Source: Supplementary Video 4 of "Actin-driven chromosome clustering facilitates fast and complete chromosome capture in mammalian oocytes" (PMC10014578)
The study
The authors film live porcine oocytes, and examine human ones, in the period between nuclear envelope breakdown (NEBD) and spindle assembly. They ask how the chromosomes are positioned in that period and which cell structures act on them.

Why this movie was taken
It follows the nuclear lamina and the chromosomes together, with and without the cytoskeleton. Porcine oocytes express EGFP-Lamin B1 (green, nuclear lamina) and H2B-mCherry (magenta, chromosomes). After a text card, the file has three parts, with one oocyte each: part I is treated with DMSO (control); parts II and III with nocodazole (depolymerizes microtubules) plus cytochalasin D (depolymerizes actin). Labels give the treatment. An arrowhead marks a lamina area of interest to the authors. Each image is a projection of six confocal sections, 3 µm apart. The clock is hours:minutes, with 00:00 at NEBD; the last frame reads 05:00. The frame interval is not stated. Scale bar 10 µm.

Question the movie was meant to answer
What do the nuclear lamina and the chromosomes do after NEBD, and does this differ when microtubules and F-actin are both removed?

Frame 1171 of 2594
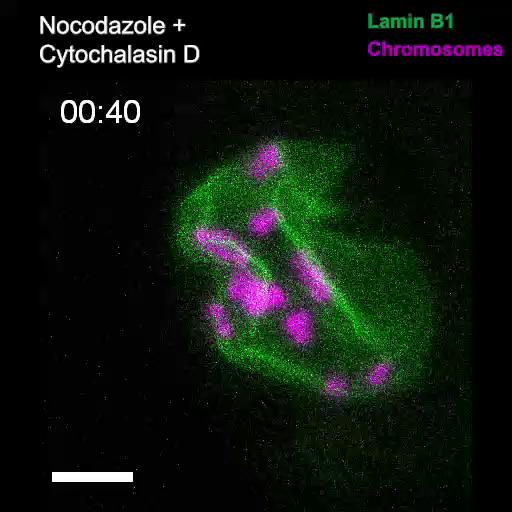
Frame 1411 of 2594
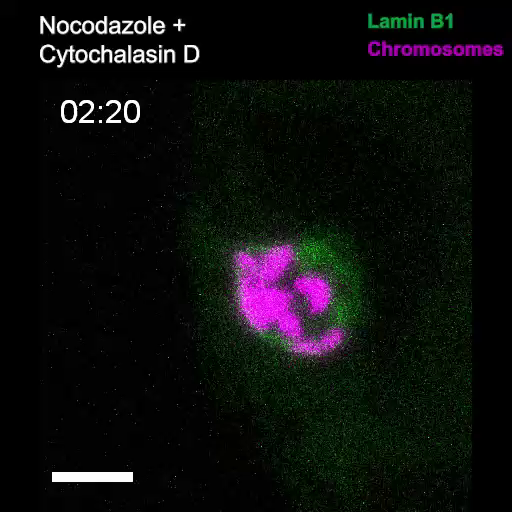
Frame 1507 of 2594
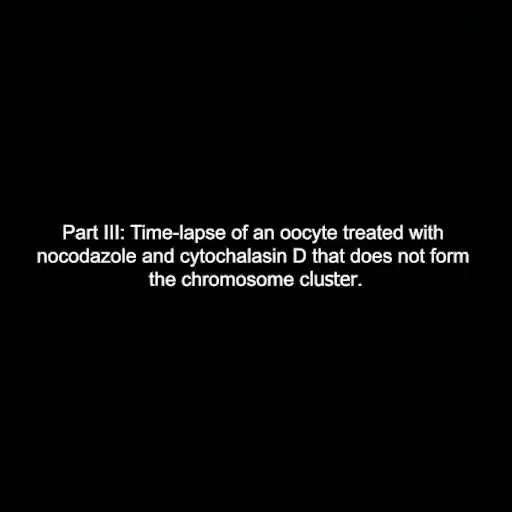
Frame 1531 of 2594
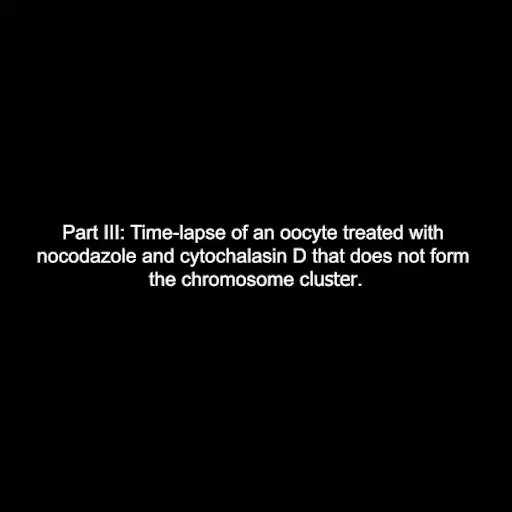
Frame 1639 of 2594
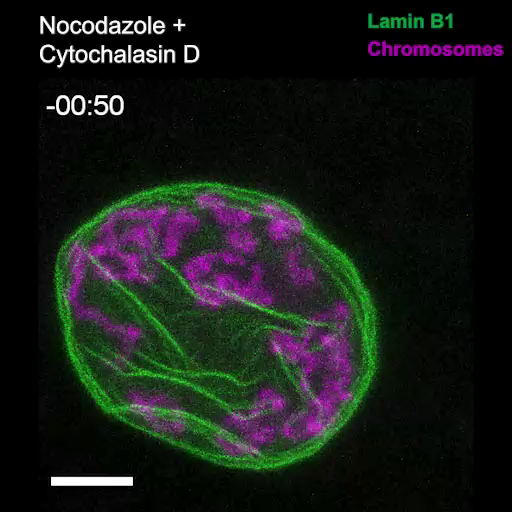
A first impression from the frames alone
Rim chromosomes lag at the corners of the shrinking lamina, as if they were loads being pulled. Seen: at 01:40 the top clump and the two clumps at the opposite end sit at or just outside the lamin B1 outline, at its tips, with lamina running between them. At 02:10 the end clumps still mark the outer edge. Inference: if chromosomes pulled the lamina, clumps should lead inward dimples. Clumps trailing at corners fit a contracting lamina or membrane dragging resistant chromosomes. This gives geometric evidence on who pulls whom, which co-movement alone cannot. Against it, one clump in part III sits on the crest of the inward buckle at 00:10-00:20, so both arrangements occur. Projection could also place clumps falsely outside the rim.

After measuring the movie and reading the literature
Rim chromosomes show no clear corner lag
In the one drug-treated pig egg cell in question, chromosomes do sit on the rim of the shrinking nuclear lamina, but the rim is not measurably more pointed there and whether they lag depends on how it is measured, so the shape does not show who pulls whom.

The tests that would decide who pulls whom, namely 3D, faster frames, a membrane label and ablation, cannot be run on this file, so the force source stays untested.

When microtubules and actin are both removed, a pig oocyte can still gather its chromosomes while its lamina shrinks. The first reader proposed that clumps at corners of the lamina, at or outside its edge, trail like loads being pulled. The claim rests on one oocyte.

The placement is right: at 01:40 one clump is at the top and two at the lower right, joined by lamin. 'Outside' is not: rim chromosomes lie a median 0.5-0.6 um inside at 01:40-02:10, and fixed thresholds find none outside, although a similar test catches the stranded clump in part III. Earlier, at 01:20-01:30, one edge method does place the top clump outside, and the other does not. 'Corners' is not supported: 4 of 4 rim clumps at 01:40 sit by rim flatter than the median. Bumps of 2 um would have been found; 1 um would not.

'Lag' is unresolved. Measured from the centroid, chromosome-bearing rim moved in slightly more than bare rim. A second method gave either sign: 3.33 against 3.92 um or 3.58 against 2.92 um by threshold, and 2.64 against 4.62 um without drift removal (p 0.09). Nothing in part II reaches significance. Part III is mixed: chromosome rim slower at 00:40-01:00 (raw p <0.01, drift-removed p 0.06-0.26) and slightly pointed at 00:20, then faster at 01:00-01:30. These are many uncorrected tests.

The simplest account is an elongated, crumpled shell rounding up. The clumps were already near its ends at 00:40, and that axis closed from 37.9 to 26.0 um by 01:50 while the short one barely changed. Attachment and mere enclosure look alike.

Part III bears on the force in another way: chromosome span falls from 32.8 to 27.5 um while lamin links the groups and then stays flat once lamin is gone. That fits lamina as carrier, in one oocyte, by correlation; the larger cluster compacts further without visible lamin.

The authors already propose that compacting lamina gathers chromosomes, show this oocyte in Extended Data Fig. 3a, and mark the lamina loss. Fig. 3 shows half of 26 double-treated oocytes stay separated. The nearest outside paper, PMC13258745, shows an actomyosin shell pushing chromosomes inward in human mitosis. Nothing new is established here.

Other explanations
1. Lamina drags resistant chromosomes that trail at corners (first reader). For: part III lag at 00:40-01:00 and pointed rim at 00:20; raw-frame lean in part II. Against: no pointed rim at 4 of 4 part II clumps, no protrusion at 01:40-02:10, lag absent in centroid radius test, reversed in part III later. About 0.15.
2. Chromosomes pull the lamina in. For: flatter rim at clumps and faster chromosome rim in some tests. Against: none significant, dark chromosome shadows in the green channel can dent the contour, and a chromosome-free tip in part III also retracts. About 0.07.
3. A third agent (membrane or ER retraction, loss of volume) shrinks shell and contents together. Not imaged; cannot be separated from lamina contraction and is compatible with the best reading.
4. Projection hides a true 3D corner or makes a false outside position: six sections 3 um apart do not cover a nucleus over 30 um wide. About 0.13.

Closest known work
PMC10014578 (opened): the source; same oocyte and same idea that lamina compaction gathers chromosomes; no geometric test.
PMC13258745 (opened, passages): nearest outside paper. In human mitotic cells the contracting perinuclear actomyosin shell stays at the outer edge of DNA and pushes chromosomes inward. Same shell-outside geometry; there actin and myosin drive it, here both cytoskeletons are drugged.
PMC6634967, Booth 2019 (opened, passages): outermost chromosomes lie right beneath the contracting network on envelope remnants; same difference.
PMC8928808 (opened, passages): lamin B dilutes at high curvature in interphase nuclei; might bear on lamin loss at part III's tip, untested.
PMC7028370, PMC7328010 (abstracts only): starfish envelope rupture; C. elegans lamina and microtubule cage; neither covers chromosome drag.
Left as new: nothing established; only an unsupported corner-lag idea and a part III span measurement in one oocyte that fits the authors' own reading.

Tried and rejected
Otsu-based contour ran into cytoplasmic haze, not used. Radial edge fails at the bottom at 01:30-01:50. Threshold 24 catches haze. First curvature script crashed. My first claim that rim chromosomes 'keep pace' is withdrawn: it held for centroid radius but not for the raw frame or every threshold. At threshold 36 the whole-rim curvature test leans to slightly more pointed chromosome rim at 00:40-01:20 (p 0.41-0.46). Part III recoil by centroid distance (17.0 to 19.9 um) is not claimed, since clumps merging on the far side can cause it.

